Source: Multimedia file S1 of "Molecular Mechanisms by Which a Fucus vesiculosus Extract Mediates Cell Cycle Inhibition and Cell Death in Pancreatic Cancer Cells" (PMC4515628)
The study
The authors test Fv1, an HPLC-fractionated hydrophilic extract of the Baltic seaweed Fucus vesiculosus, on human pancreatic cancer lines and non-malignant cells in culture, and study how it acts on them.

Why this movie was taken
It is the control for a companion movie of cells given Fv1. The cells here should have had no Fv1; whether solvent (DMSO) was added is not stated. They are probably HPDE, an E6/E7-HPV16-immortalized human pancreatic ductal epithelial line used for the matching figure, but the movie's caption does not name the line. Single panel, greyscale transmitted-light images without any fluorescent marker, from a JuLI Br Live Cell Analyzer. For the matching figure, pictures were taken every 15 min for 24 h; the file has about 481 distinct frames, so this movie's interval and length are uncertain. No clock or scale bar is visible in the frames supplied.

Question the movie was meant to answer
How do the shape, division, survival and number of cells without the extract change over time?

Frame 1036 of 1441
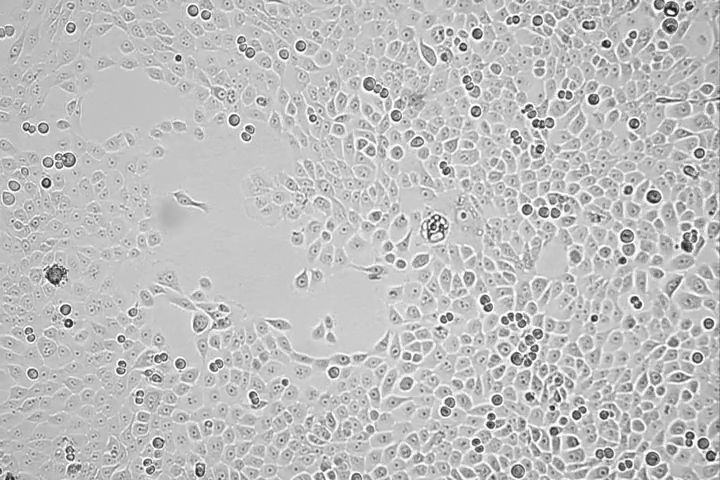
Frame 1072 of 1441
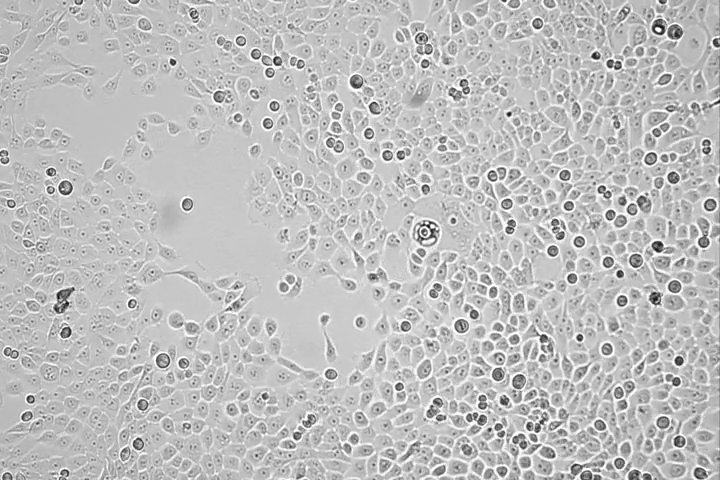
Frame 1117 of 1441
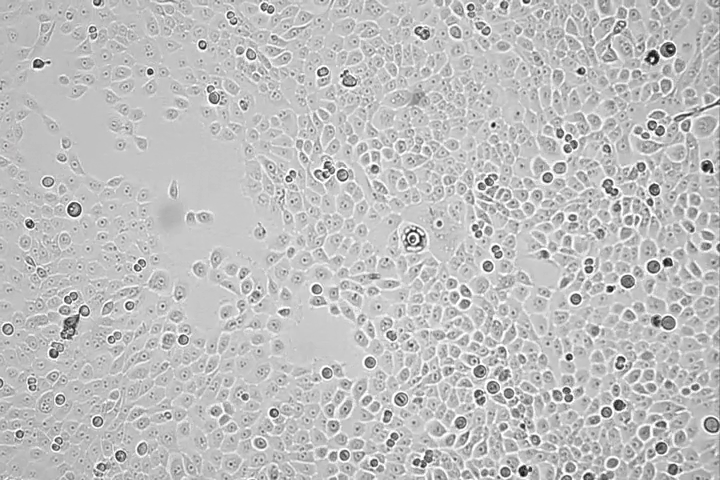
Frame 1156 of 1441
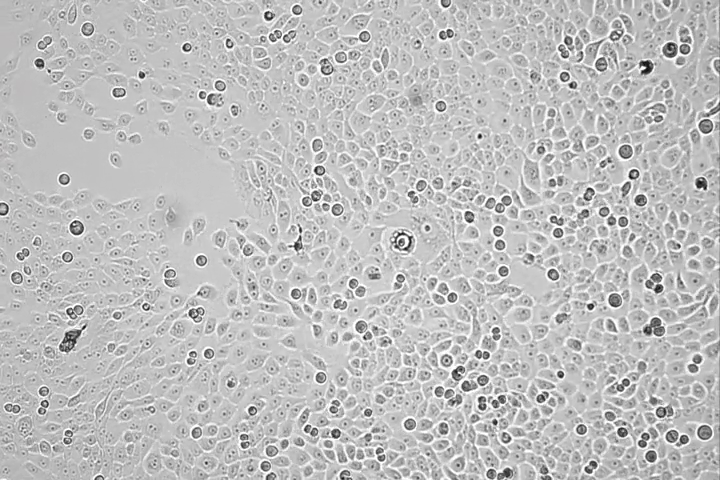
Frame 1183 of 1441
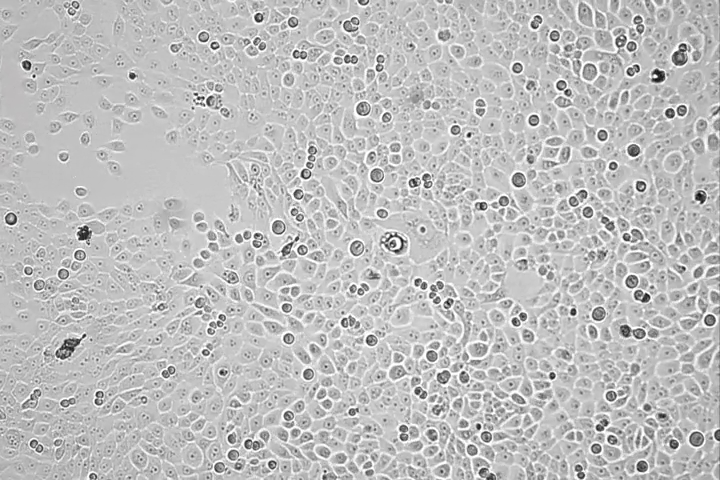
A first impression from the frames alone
A cell arrested with a metaphase-like bar goes through ragged, round and shrunken states, then a large vacuolated flat cell occupies its place. Seen: a large round cell with a dark central bar stays undivided for about 65 pictures (988 to 1195), when typical rounding lasts about 4 to 6. It turns mottled, rounds again, and looks dark and ragged near 1358. By 1399 to 1441 a large, granular, vacuolated flat cell lies there. Known: prolonged mitosis can end in death or slippage. Inference: late slippage, recovery from a death-like state, or a neighbour engulfing the remains. The last two would be unusual in an untreated control.

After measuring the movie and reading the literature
A stalled dividing cell shrivels, then flattens again
In the untreated culture, one large cell that failed to divide for about 70 pictures became lumpy, dark and shrunken, then within one or two pictures paled in the same spot and lay as a grainy mass against a neighbouring newborn cell, probably by a late exit from the stalled division, although uptake by that neighbour or collapse of a dead cell cannot be excluded.

This concerns one cell. Among 54 long-lived round bodies viewed in this control, no other went from dark and ragged to pale and flat. The tests that would decide its fate, with chromatin, membrane and caspase markers, cannot be run on this movie.

Most cells here round up, divide and flatten quickly: large round bodies last a median of five stored pictures. This one starts as a large flat cell, rounds at file frames 982-985 and shows a clear metaphase-like bar until about 1045. It stays round and undivided until about 1192, some 69 picture steps. The bar is not visible for all of that time, so mitosis in the later part is inferred. The movie seems to have lost one picture in six; corrected for this, and if pictures came every 15 minutes, the arrest lasted about 21 hours.

The cell then turns mottled, rounds again, and from 1345 to 1363 is dark, ragged and shrunken. The body is not shed and no distant cell arrives. Between 1363 and 1369 it loses its darkness and halo where it lies, while focus and surroundings are unchanged.

The first description needs one correction. The 'large vacuolated cell' is a shared outline of the paled body and, above it, a product of a neighbour's division at about 1312. A profile shows two dark bands holding their places as the gap between them dims. The doubled area is therefore largely a merger, and the main vacuole lies in the neighbour's lobe.

Late slippage is the simplest account: the cell left mitosis undivided and flattened against its neighbour. Two other long-round cells flatten undivided, though neither was ragged first. Against it, four of four other cells that turned dark and ragged stayed dark, no nucleus can be resolved in the final mass, and the mass is lobed again at the end. Those four suggest either that this cell was not dying as they were, or that something else, such as uptake by the neighbour, removed its dark look. No cup or inward movement is seen, but brightfield cannot exclude it.

The source paper says untreated cells divided normally and shows a normal example in Fig. 3, so this event is not in it. Its kind is known: arrested cells die or slip out, spontaneous arrest with agitated slippage is described in Ras-activated fibroblasts, and adherent neighbours can engulf mitotic cells. The Fv1 movie gave no clear repeat in the sample examined.

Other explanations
(a) Uptake of the dying or dead body by the adjacent daughter cell, or entosis; about 27%. For: shared outline from 1369, vacuole in the neighbour lobe from about 1387, halo lost between them. Against: no cup or ring around the dark body, the lower band does not move into the upper one, the change takes one to two pictures. Brightfield cannot test whether a membrane encloses the body.
(b) Death, with the corpse flattening or losing contrast; about 17%. For: 4 long-round comparators turn ragged and dark, at (64,187), (651,223), (480,349) and (663,287); the focal cell looked like them for about 7 pictures. Against: those 4 stay dark as long as followed (about 15 to 25 pictures or to the end of the movie), whereas this one pales.
(c) Recovery from real apoptosis (anastasis); about 6%. Shape alone cannot show caspase activation, and vigorous movement accompanies slippage. 0 of 4 ragged comparators recovered.
(d) Shed body replaced by an unrelated cell from elsewhere: excluded by frame-by-frame tracking, apart from the named neighbour.

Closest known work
PMC4562906 (passages opened): nearest. Spontaneous prolonged mitotic arrest then slippage with vigorous cell movement, without antimitotic drug, in fibroblasts with activated H-Ras, giving multinucleate cells. Same: arrest, agitation, exit undivided. Differs: oncogene-induced, nuclear marker used, this type absent from its controls. Left as new: only a single unmarked, untreated epithelial cell with a dark, shrunken interval before flattening.
PMC3006339 (passages opened): death and slippage compete during drug-induced arrest; HeLa arrest averaged 28 h with death blocked. Same two fates, similar duration; drug-treated cancer cells.
PMC5505699 (passages opened): mitotic cells engulfed by adherent neighbours, constitutively in MCF7 and HCT116 and more with antimitotic drugs. Relevant to rival (a); internalisation is shown there, not here.
PMC6170572 (passages opened): recovery after blebbing and shrinkage once an apoptotic stimulus is washed out; no stimulus or caspase marker here.
PMC9520339 (passages opened): death or slippage after drug arrest in several lines.
PMC3279386 (attempted; unavailable): cited in PMC6170572 as partial activation of apoptosis by mitotic arrest; not checked.

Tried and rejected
Focus, lighting or drift as the cause of the paling: control region and sharpness are flat. Spliced frames: dropped pictures recur every fifth step, but none falls between 1360 and 1369. Replacement by a cell from afar: rejected by tracking. Area doubling as pure respreading: rejected, since the segmentation merges body and neighbour, as it already did at 1357 (199 px) and, with other daughters, at 1318 (390 px). Finding a second full example: all 54 long tracks viewed, none found. A clean count of arrested mitoses was not possible, because the tracker also picks up debris and vacuolated bodies, and cells leaving the field lose their fate. Searches for HPV E6/E7 cells with prolonged mitosis gave no closer match.

